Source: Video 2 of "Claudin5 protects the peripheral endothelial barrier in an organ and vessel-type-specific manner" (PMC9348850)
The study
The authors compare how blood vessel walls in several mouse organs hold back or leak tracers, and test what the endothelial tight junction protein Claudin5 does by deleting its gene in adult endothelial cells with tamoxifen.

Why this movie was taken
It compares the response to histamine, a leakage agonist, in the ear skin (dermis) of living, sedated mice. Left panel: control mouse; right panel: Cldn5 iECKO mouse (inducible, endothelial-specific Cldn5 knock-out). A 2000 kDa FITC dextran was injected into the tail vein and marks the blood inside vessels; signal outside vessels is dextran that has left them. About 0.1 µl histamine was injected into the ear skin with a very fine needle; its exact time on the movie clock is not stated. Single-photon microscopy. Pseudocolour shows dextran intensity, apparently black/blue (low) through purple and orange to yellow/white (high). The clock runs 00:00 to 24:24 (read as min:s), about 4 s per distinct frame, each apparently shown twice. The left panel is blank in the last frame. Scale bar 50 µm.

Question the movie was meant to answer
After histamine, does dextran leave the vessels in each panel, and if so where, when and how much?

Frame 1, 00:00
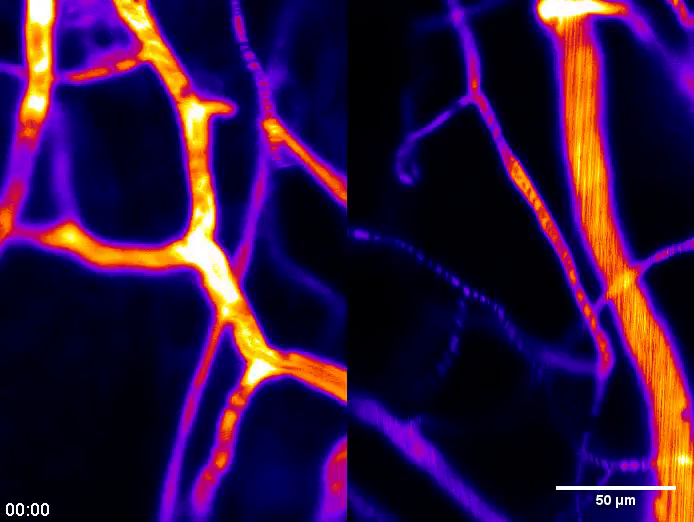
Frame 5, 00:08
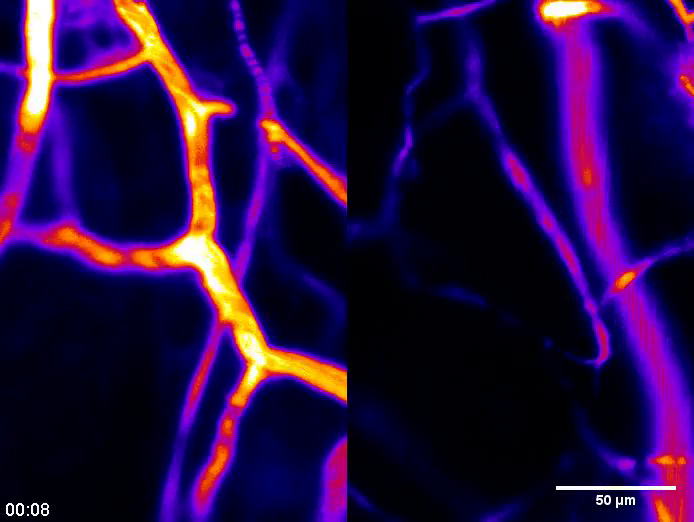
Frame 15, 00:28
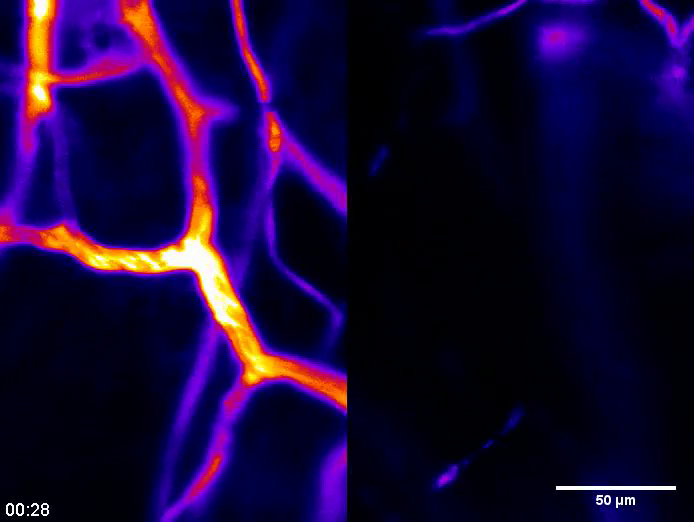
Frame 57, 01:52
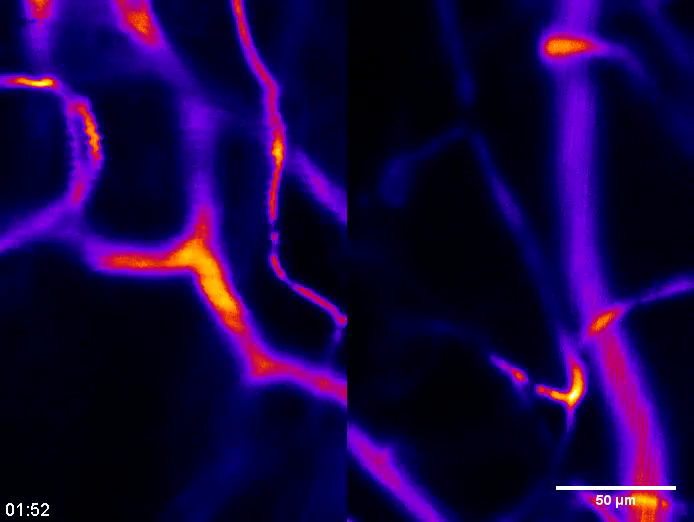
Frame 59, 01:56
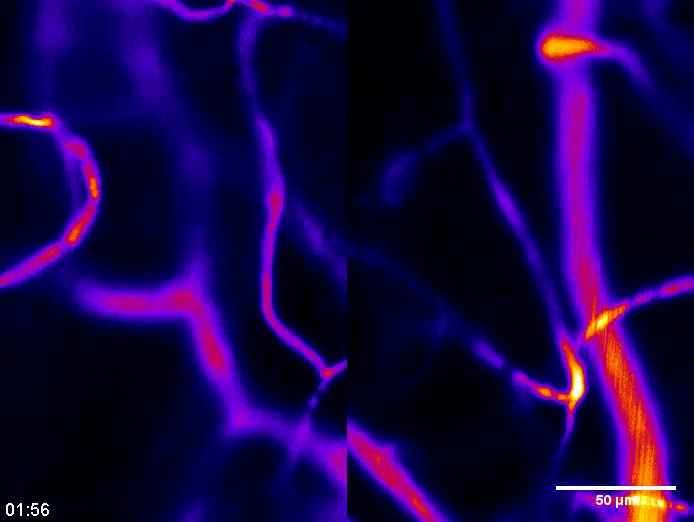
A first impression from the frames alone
The same capillary branch is a blunt, plasma-filled stub before any visible leak, opens as leakage begins, gaps repeatedly, and ends as a stub again. Frames: at 00:00-01:20, with the trunk mostly sharp, this branch already ends as a short blunt stub with nothing visible beyond it. By 02:48 it carries dextran across. Gaps interrupt it at 04:52-05:00 and on most sampled frames from 09:44 to 13:56, and the stub is back from 22:56. The notes treat the final stub as a new blockage and miss its likeness to the starting state. Inference: a recurrent stop at one place suits a fixed feature, such as a contractile mural cell, a precapillary sphincter-like narrowing, a sharp bend or a site where leukocytes lodge, better than random cell traffic. Opening near the first leakage could reflect histamine changing vessel tone or flow. The alternatives are a branch dipping out of focus (the field shifted between 01:20 and 02:48) and red-cell packing.

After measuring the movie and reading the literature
Gaps drift slowly along one skin capillary
In one histamine-treated mouse ear, the dark gap that makes a small vessel look like a blunt stub is not a permanent block: gaps glide along the vessel at about 0.1-0.5 micrometres per second, in both directions, as blood cells would if flow had almost stopped.

Three tests the causal claims need cannot be run here: labelled cells, a vehicle injection and a z-stack. What follows describes one branch in one mouse.

A small side branch leaves the trunk, crosses a thin vessel and continues as a diagonal capillary. The first reader saw a stub at the start, an open branch, repeated gaps and a stub again, and inferred a fixed feature at one place.

The stub is real. For about 80 s a dark gap sits 17-30 um from the trunk with about a tenth of the filled signal. It is not focus: similar planes show the branch blunt (frames 21-33) and filled (69-75). It fills by about 1:36-1:48, before visible leak at about 3:20-4:00, so it does not open as leakage begins.

The kymograph changes the interpretation: the gaps move. One runs out by about 4:30. A second leaves the trunk side at about 5:00 at 0.5 um/s, crossing the stub stretch without a pause. A gap returns at 0.1 um/s. A third enters at 9:40-9:48 and drifts back. The stub position is then plasma-filled until about 20:00, when new gaps arrive from the far end and make the final stub.

Of five gap episodes at the stub stretch, two lingered, two passed and one was still there at the end. Occupancy also peaks there, at 33% of frames. A single gate is therefore not supported, but a mild narrowing or junction that slows some cells is not excluded. No constriction was measured where plasma allowed it.

The one pair of gaps present together steps together (0.61; at most 0.19 shifted), which suits carriage by sluggish plasma. Against a rigid column, they moved unequally and their spacing shrank. Profile correlation is 0.85 here and 0.09 in a fast capillary, but 0.72 in a Video 1 vessel without travelling gaps, so the trajectories carry the claim. Two of six control-panel vessels show travelling gaps; none of five Video 1 vessels does, with focus jumps limiting that negative.

The best reading is blood cells drifting in a nearly stagnant capillary. Their identity, how they move and any role of histamine are untested. Fig 4B displays the stub and gaps without comment. Stalled blood as shadows in dye-filled plasma is known in brain, and slowed capillary flow is known in this ear assay with VEGFA. What remains new is a description of slow, reversing gap travel in one skin capillary.

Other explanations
1. Fixed gate or constriction at one point as the main cause (first reader), about 5%. For: start and end gaps overlap (17-30, 24-34 um), occupancy peak, lumen dim there. Against: 2 of 5 episodes pass, gaps occur throughout 10-80 um, no width change seen.
2. Mobile plugs plus a mild narrowing or junction that slows some of them, about 25% (not exclusive with the best reading). For: 2 of 5 linger at 17-30 um; an early gap stands near 35 um, close to a vessel crossing. Against: the returning gap kept its speed. Untested: no wall or mural-cell label.
3. Crawling intraluminal leukocytes for some gaps, about 20% (sub-case of mobile plugs). For: speed, length and the unequal motion of the paired gaps. Against: correlated steps, reversals, and a train of gaps. Untested without a label.
4. Branch leaving the focal plane, <3%: similar planes show both states and sharp gaps glide in a stationary field.
5. Aliased fast traffic, <3%: smooth trajectories, against 0.09 correlation in the fast vessel.
6. Histamine, needle pressure or tissue shift starting the motion: cannot tell. A field jump of about 50 px falls at about 1:56-2:00.

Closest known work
Nearest opened: PMC11537984 (passages): stalled blood seen as shadows in dye-filled plasma near pericyte somata, with leukocyte stalling, in mouse brain. Same: dark gaps in dye-filled capillaries. Differs: organ, injury or disease, and stalls at constrictions, whereas here gaps travel.
PMC6048163 (passages): same ear-skin assay; VEGFA leakage coincides with capillary dilation and slower flow; capillary flow <100 um/s. Differs: agonist; no shuttling gaps in the passages returned.
PMC10495839 (passages): brief cortical capillary stalls, most <8 s. Differs: brain, shorter, plug not tracked.
PMC8962364 (passages): pericyte loss raises stalling through leukocyte-endothelial interaction, brain.
PMC6750893 (not opened, abstract only): red cells and flow balance at bifurcations.
Left as new: only a description of minutes-long, reversing gap travel in one ear-skin capillary. Keyword searches found no closer match, which is weak evidence of absence.

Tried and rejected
First registration failed on a library argument, redone. Registration left about a 10-px offset in the first 30 kept frames, so an early path was used. Fixed gate tested by occupancy, transit and width: rejected as main cause, but a mild slow site is not excluded. Profile correlation alone is not specific (0.72 in a Video 1 vessel without travelling gaps, 0.41 in a deep control vessel); dim vessels also cross the gap threshold (25% of frames in the fast capillary, 32% in the deep vessel), so trajectories, not these scores, carry the claim. Spacing in the late train: weak peak near 9 um (0.09), no claim. Knock-out panel not measurable through leak. No further test was run for this revision.

